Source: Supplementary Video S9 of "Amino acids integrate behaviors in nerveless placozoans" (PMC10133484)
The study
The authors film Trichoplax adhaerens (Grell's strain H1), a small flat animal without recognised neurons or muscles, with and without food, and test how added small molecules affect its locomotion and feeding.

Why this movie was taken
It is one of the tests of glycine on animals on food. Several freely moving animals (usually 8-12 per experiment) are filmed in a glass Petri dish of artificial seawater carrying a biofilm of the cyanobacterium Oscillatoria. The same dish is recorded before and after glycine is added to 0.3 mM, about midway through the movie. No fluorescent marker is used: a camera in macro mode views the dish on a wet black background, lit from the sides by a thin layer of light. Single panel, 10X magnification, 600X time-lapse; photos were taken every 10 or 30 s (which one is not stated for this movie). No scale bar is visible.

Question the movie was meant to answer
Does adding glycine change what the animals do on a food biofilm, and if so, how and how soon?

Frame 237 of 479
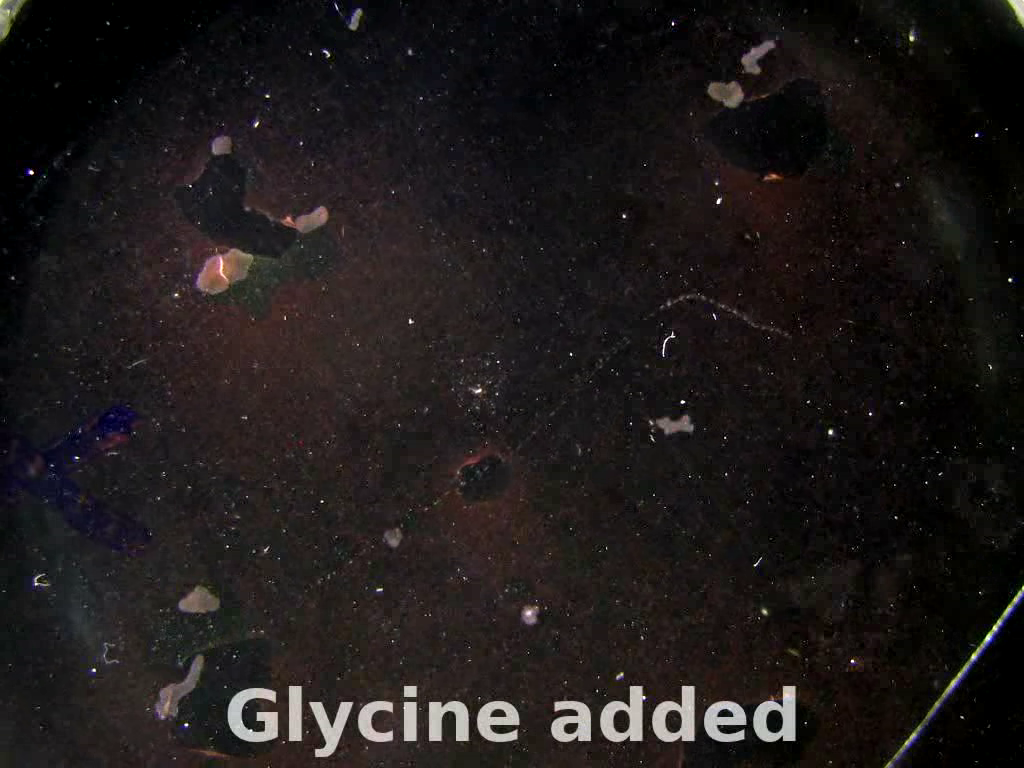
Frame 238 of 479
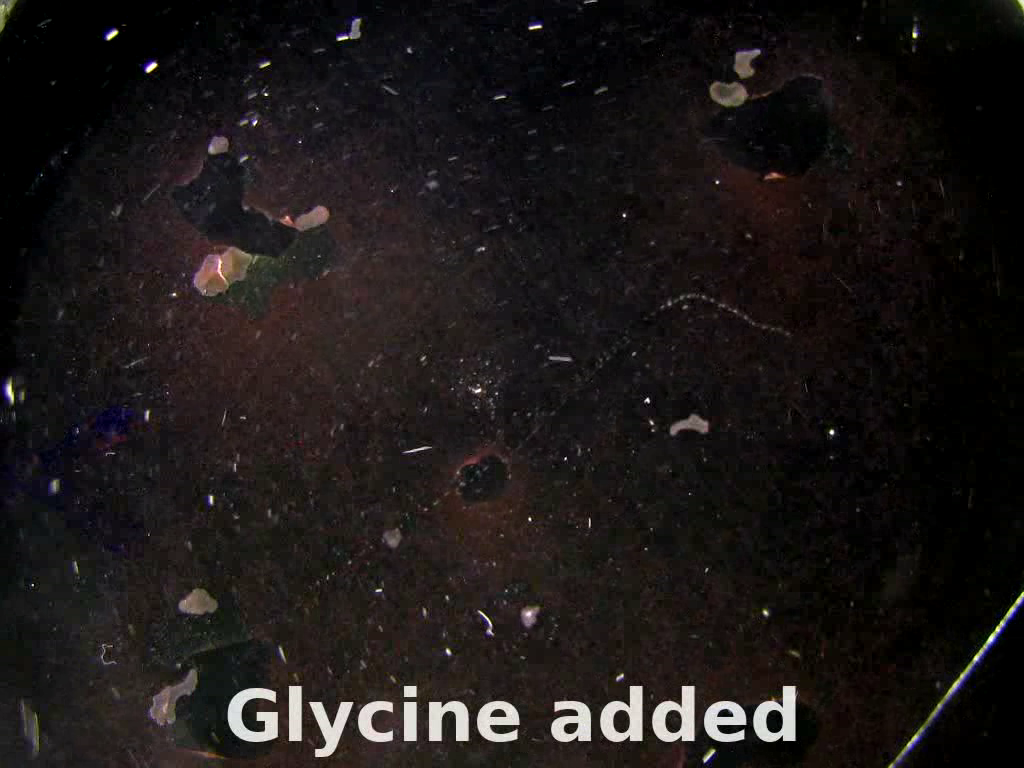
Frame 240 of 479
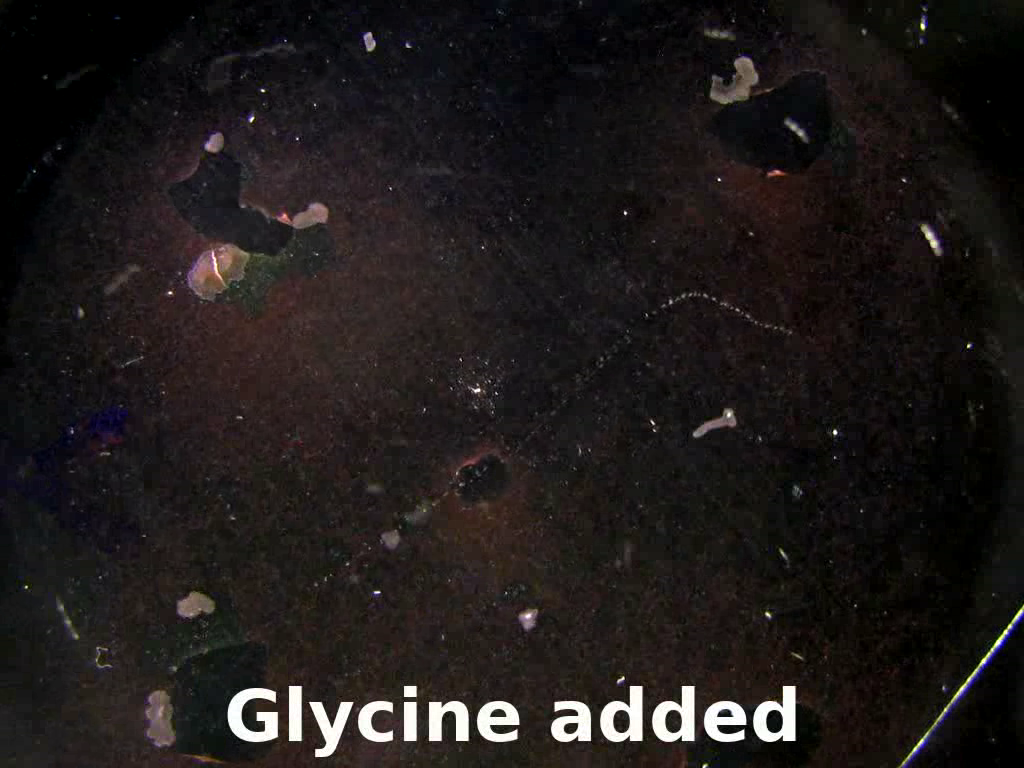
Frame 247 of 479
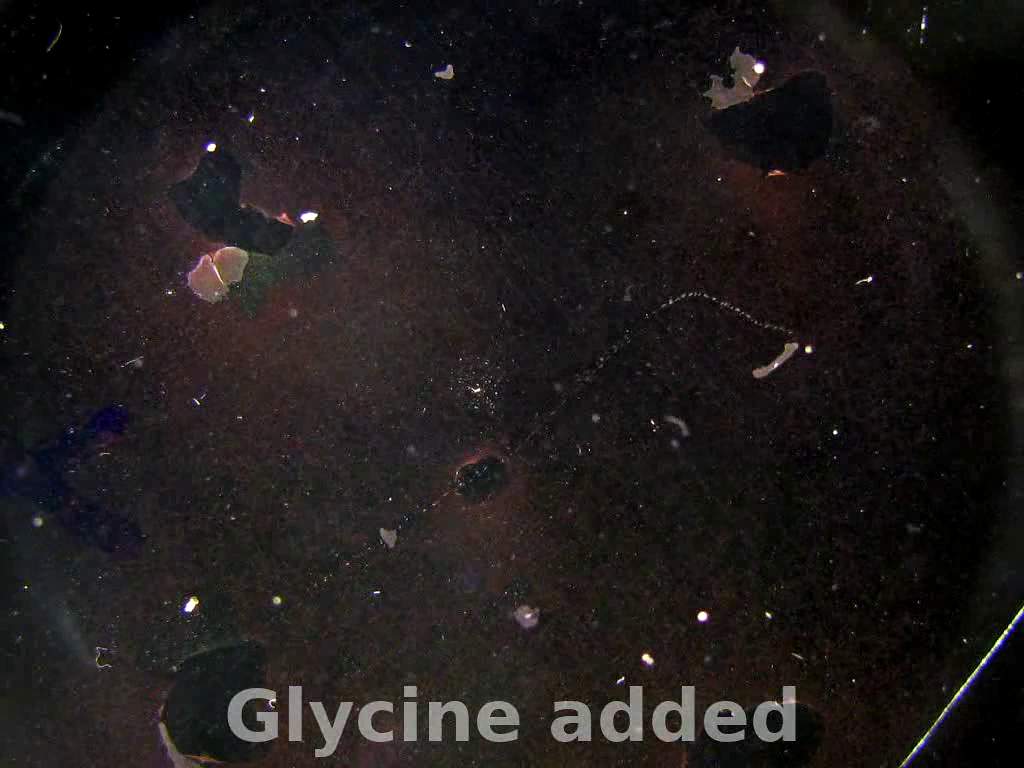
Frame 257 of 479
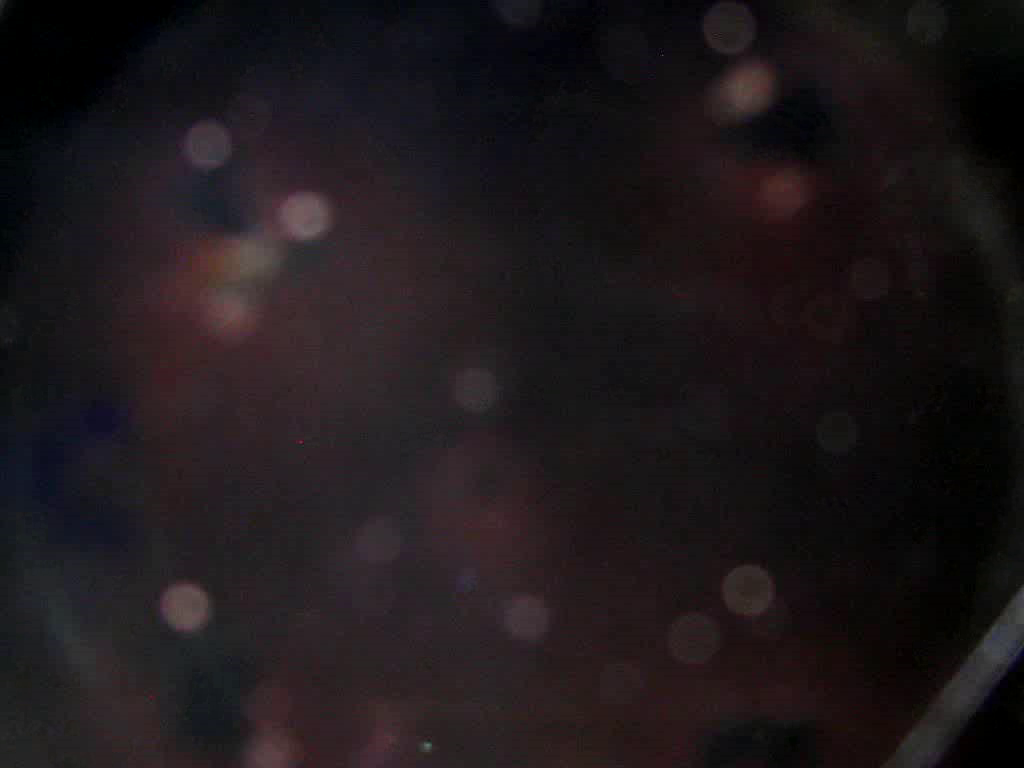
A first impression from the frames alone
Delayed, clustered folding after glycine, with the large feeding pair contracting last. Seen: the animals hold or spread for the first frames after the water is stirred. Three resting animals out of contact then become compact and bright by 246-247, and the original pair contracts and separates just after. Suspended particles are sharp again by then. Known: strong contraction and folding also occurred here singly before glycine. Inference: a shared waterborne cue acted with a lag. The spread between small and large animals could reflect dose build-up under a flat body, body size, or a secondary signal from already folded neighbours. Delayed mechanical irritation is not excluded, and the lower-left animal was already shrinking.

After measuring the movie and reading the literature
Three animals fold together as water moves again
In one dish, three of about ten or eleven Trichoplax, resting and not touching, crumpled into bright lumps almost together a few frames after glycine was added, but the water was also disturbed a second time in that same interval, so neither a delayed effect of glycine nor its cause can be established.

The decisive test, a seawater-only addition to resting animals on food, is not in the supplied movies, so the cause of this event is untested.

What is seen is real but small: 3 of about 10-11 animals, in one dish, once. Three resting Trichoplax, none touching another, crumpled into bright lumps at frames 244-247. Areas fell from 928 to 167, 286 to 121 and 519 to 170 pixels, and the lumps lasted about 20 frames. One comparable interior lump was found in the 233 frames before glycine. The large feeding pair retracted from 247-248, so it was last.

The quiet lag is not supported. The water was settling, but it was disturbed again in the interval of folding. Floating particles moved a median of 8-10 pixels per frame at 241-244, then 28.6 at 244-245, then settled. Large floaters jumped and new bright round objects appeared, while a gliding animal took ordinary steps, so this is not a long cut.

My best reading, at about 55%, is that this second pulse of water or solution triggered the folding. Several measurements speak against it. Of three disturbances only one came with folding: the stronger first stirring did not fold these animals, and at the third, at 265, one lump reopened. Two of the three animals were already shrinking, and the lower-left one already brightening, before the pulse. The upper-right pair drew in at 250-256 and then spread again, and one small central animal shrank slowly, which leaves room for a slower, wider response to glycine. Shear and dose cannot be separated, and the camera interval hides the order of pulse and fold.

A general glycine effect is not favoured either. Most animals made no lump, and in Video 12 glycine on clean glass gave no compaction, although those animals were not on food. A signal from neighbours is not needed, since the three began together. The pair's contraction is probably ordinary: it had shrunk and separated before glycine, and the paper describes contraction and departure at the end of each cycle.

The source paper's text, Figure 6 and Data_Sheet_3 report suppressed feeding, not acute folding. The nearest opened work describes folding under SIFGamide and easier detachment by a pipette stream in calcium-free water. What is left as new is one unexplained cluster, useful mainly as a warning about liquid handling.

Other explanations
1. Delayed chemical response to the first dose of glycine, with the pulse coincidental or merely adding to it: about 25%. For: the stronger first stir gave no lumps; two animals were shrinking before the pulse; the upper-right pair and one small central animal also drew in later. Against: all three abrupt folds fall in the interval of the pulse; Video 12 shows no compaction.
2. Independent end-of-feeding contractions falling together: about 13% for the three; the likeliest account of the large pair, which had shrunk from 2365 (226) to 1651 px (236) before the stirring and been apart at 128-182. Against for the three: one comparable lump in 233 control frames.
3. Signal from folded neighbours: about 3%. The three began together, two of them about 400 px apart; the pair's 2-3 frame lag is compatible with it.
4. Dose build-up by body size: about 2%. Small central animals did not fold early.
5. Imaging artefact: about 2%. Sharpness and registration are stable at 244-246, and outlines shrink.

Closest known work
Nearest opened: PMC5612019 (passages). SIFGamide makes animals partly detach, fold and writhe, and animals in calcium-free water are more easily detached by a pipette stream. Same: folding to a waterborne substance, and detachment by flow. Differs: peptide or calcium-free water, not glycine on food. Left as new: only that three separate animals on food folded together during a glycine experiment, cause unknown.
PMC10133484 (opened): source paper; contraction at cycle end and lumps in 3 mM glutamate, no acute clustered fold.
PMC4558020 (opened, passages): pauses and churning in feeding; the passages read describe no cluster.
PMC8864292, PMC5771587, PMC10089153: seen in search results only, not opened.

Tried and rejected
Splice or long gap at 244-245: not supported, glider steps and pair area are continuous. Focus or registration artefact: shifts at most 0.4 px at 244-246 and sharpness stable; defocused frame 257 excluded. A first particle count was weak (25 vanished at 245, against 3-20 in nearby quiet frames) and crashed at the defocused frame; the median-subtracted displacement recovers the known first stirring, but it is a nearest-neighbour measure and noisy, not true tracks. First top-flank ROI was below threshold and replaced. First full-stack load ran out of memory. Video 6 counts are dominated by drop edges. Bright objects at 254-265 near (725,32) and (744,584) are floaters.

